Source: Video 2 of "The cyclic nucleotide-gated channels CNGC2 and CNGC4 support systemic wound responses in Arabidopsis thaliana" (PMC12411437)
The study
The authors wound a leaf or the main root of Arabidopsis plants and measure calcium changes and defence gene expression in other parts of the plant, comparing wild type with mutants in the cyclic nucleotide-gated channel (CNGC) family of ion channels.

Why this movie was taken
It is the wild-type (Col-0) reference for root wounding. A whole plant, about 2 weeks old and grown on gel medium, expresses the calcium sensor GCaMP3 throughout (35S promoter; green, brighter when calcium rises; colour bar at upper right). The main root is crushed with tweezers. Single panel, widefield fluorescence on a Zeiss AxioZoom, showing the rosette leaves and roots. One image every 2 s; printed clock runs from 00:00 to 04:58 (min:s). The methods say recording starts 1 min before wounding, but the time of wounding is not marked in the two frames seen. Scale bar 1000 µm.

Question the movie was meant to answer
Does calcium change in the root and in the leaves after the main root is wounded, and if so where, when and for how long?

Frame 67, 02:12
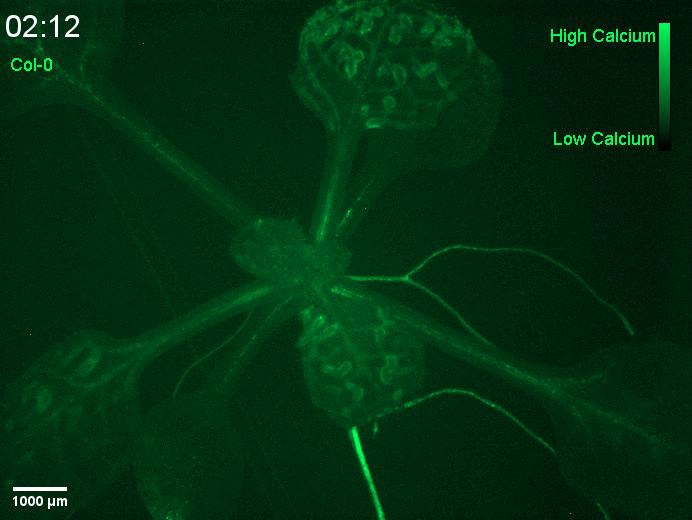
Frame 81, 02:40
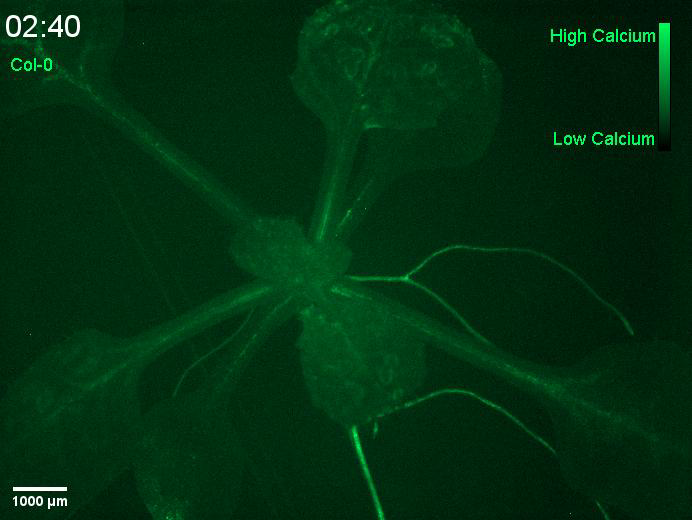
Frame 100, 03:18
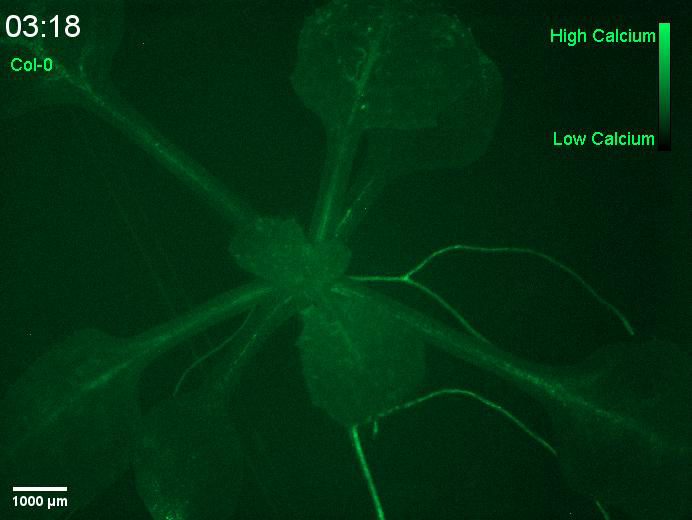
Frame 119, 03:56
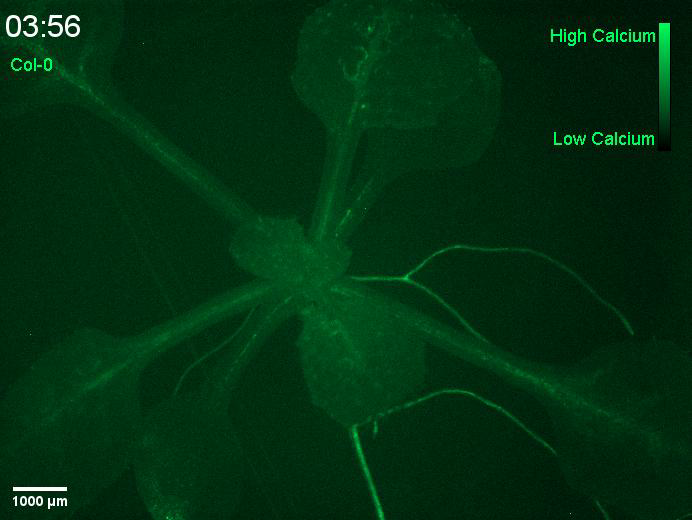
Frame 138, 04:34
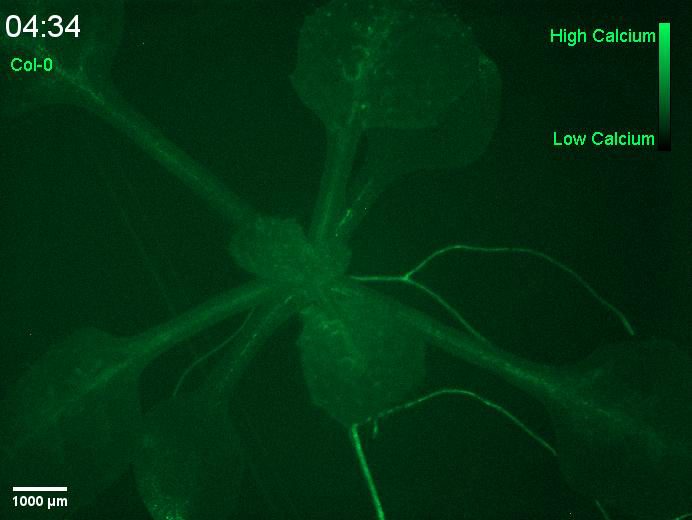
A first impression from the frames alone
A second, slow and sustained calcium rise along main veins after the fast wave has faded. Seen: after the fine-vein network fades, the midribs brighten again from about 02:10 to 02:40, plateau near 03:00 to 03:20 and stay raised at 04:58. The main root near the wound is back at its starting brightness by 03:18. The distal response therefore outlasts the visible root response, and the background does not predict a two-phase leaf response. Inference: it could be a slower wound signal, renewed trigger release, late seepage of the first trigger out of the thick midrib, or channels recovering from a refractory state. The leaves hold still and stay sharp, which argues against refocusing.

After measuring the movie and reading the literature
Some leaf midribs brighten twice after root wounding
After a root is crushed, a quick calcium flash runs through the leaf veins and fades, and in some leaves the tissue along the main vein then slowly brightens a second time and widens, staying bright after the wounded root has returned to normal.

No mock-handled plant was filmed, the second phase was not tested by cutting or by another sensor, and the only other wild-type root-wound movie does not show it. Within those limits, part of the first reader's observation is real.

Crushing the root sends a quick calcium flash through the leaf veins. The plant jumps at wounding but is then still to about 0.2 px, so I compared with frames 34-37. I placed each axis on the early wave only and divided out the slow gel drift. A second rise then remains in 3 of 5 main veins: young leaf 6.6 to 10.2 counts, top leaf 10.1 to 15.2, upper-left leaf 7.3 to 9.6, against 0.3-0.9 in bare gel. In the left and right older leaves the axis merely holds a plateau (rise 0.4 and 0.2), so the claim is narrowed. The root near the wound is back at its starting level by frames 100-110, so these midribs do outlast it in this plant. The paper scores most wild-type roots as slower than that.

The second phase looks different from the first. The flash is a thin line; the later signal in the young and top leaves widens to about 0.2 mm over 100-150 s. I think the response is creeping out of a thick vein into the tissue around it, with deep and surface cells summed in the image. A slower wave leaving the veins is known (PMC9586480). This cause is inferred. A separate later signal in the vein is the main rival. Renewed root input is less likely because no base-to-tip front is seen, but xylem flow is invisible.

Repeats: Video 4 (cngc19-1) has second rises in 2 of 2 midribs, one with a true dip and one a shoulder. Video 9 (cngc2-1) has 2 of 4, one weak, with no usable drift check. Video 6 has 0 of 2; Videos 11 and 1 show none. So it happens in more than one plant but is not constant, and one plant per genotype says nothing about gene roles.

The paper scores long-lasting leaf signals (Fig 5), but its traces end at 200-220 s with single smooth peaks, including wild-type midribs. It does not describe a second rise. What is left as new is small: some midribs fade, brighten again and hold. It needs longer films, mock handling and a calcium-insensitive control.

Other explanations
1. A separate later calcium signal in the same vascular cells (refractory recovery, internal stores, long slow-wave depolarisation): about 22%. For: true on-axis dip and rise. Against: widening, no cell resolution, absent in Video 11.
2. New or lingering chemical input from the root or xylem: about 10%. Against: root near the wound recovered by f100-110 and no base-to-tip front. Xylem contents are invisible and no severing was done.
3. Drift, movement, focus: about 8% as the whole cause. It can explain the small late blade and root rises and much of the left/right leaf rise. It does not explain the young, top and upper-left axes.
4. Response to blue light, handling, drying or pH: about 10%. The pre-wound minute is flat in most veins, but no mock-handled movie exists. Untested.

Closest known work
PMC9586480 (Bellandi 2022), opened at keyword passages only: fast vascular wave, then slower distal wave leaving the veins. Same: two stages and outward spread. Left as new: a midrib that fades and brightens again, held for over 100 s, in some leaves. 
PMC12411437 (source), opened: lasting leaf signals and wave width from the midrib; no second rise.
PMC10975207, opened at keyword passages: systemic calcium after heat wounding to about 4 min; no two-phase midrib in what was read.
PMC11850895, opened by keyword, no match.
PMC13535209, PMC9923213, PMC13614382, PMC12187931: search openings only. Moe-Lange 2021, Nguyen 2018, Kumari 2019: not opened; a match there is untested.

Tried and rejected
True pre-wound baseline: rejected, leaves moved. ROIs picked by late brightness: not used as proof; they made all five veins seem to rebound. Axis test with gel correction cut this to 3 of 5. Automated second-rise maps also marked late-arriving first waves in Videos 6 and 9 and trichomes and moving edges in Video 11, so were not counted as repeats. Non-responding pixels reach 4.6 counts at the 99th percentile, so single-pixel rises are weak evidence; vein averages were used. V9 drift estimate was uninformative.

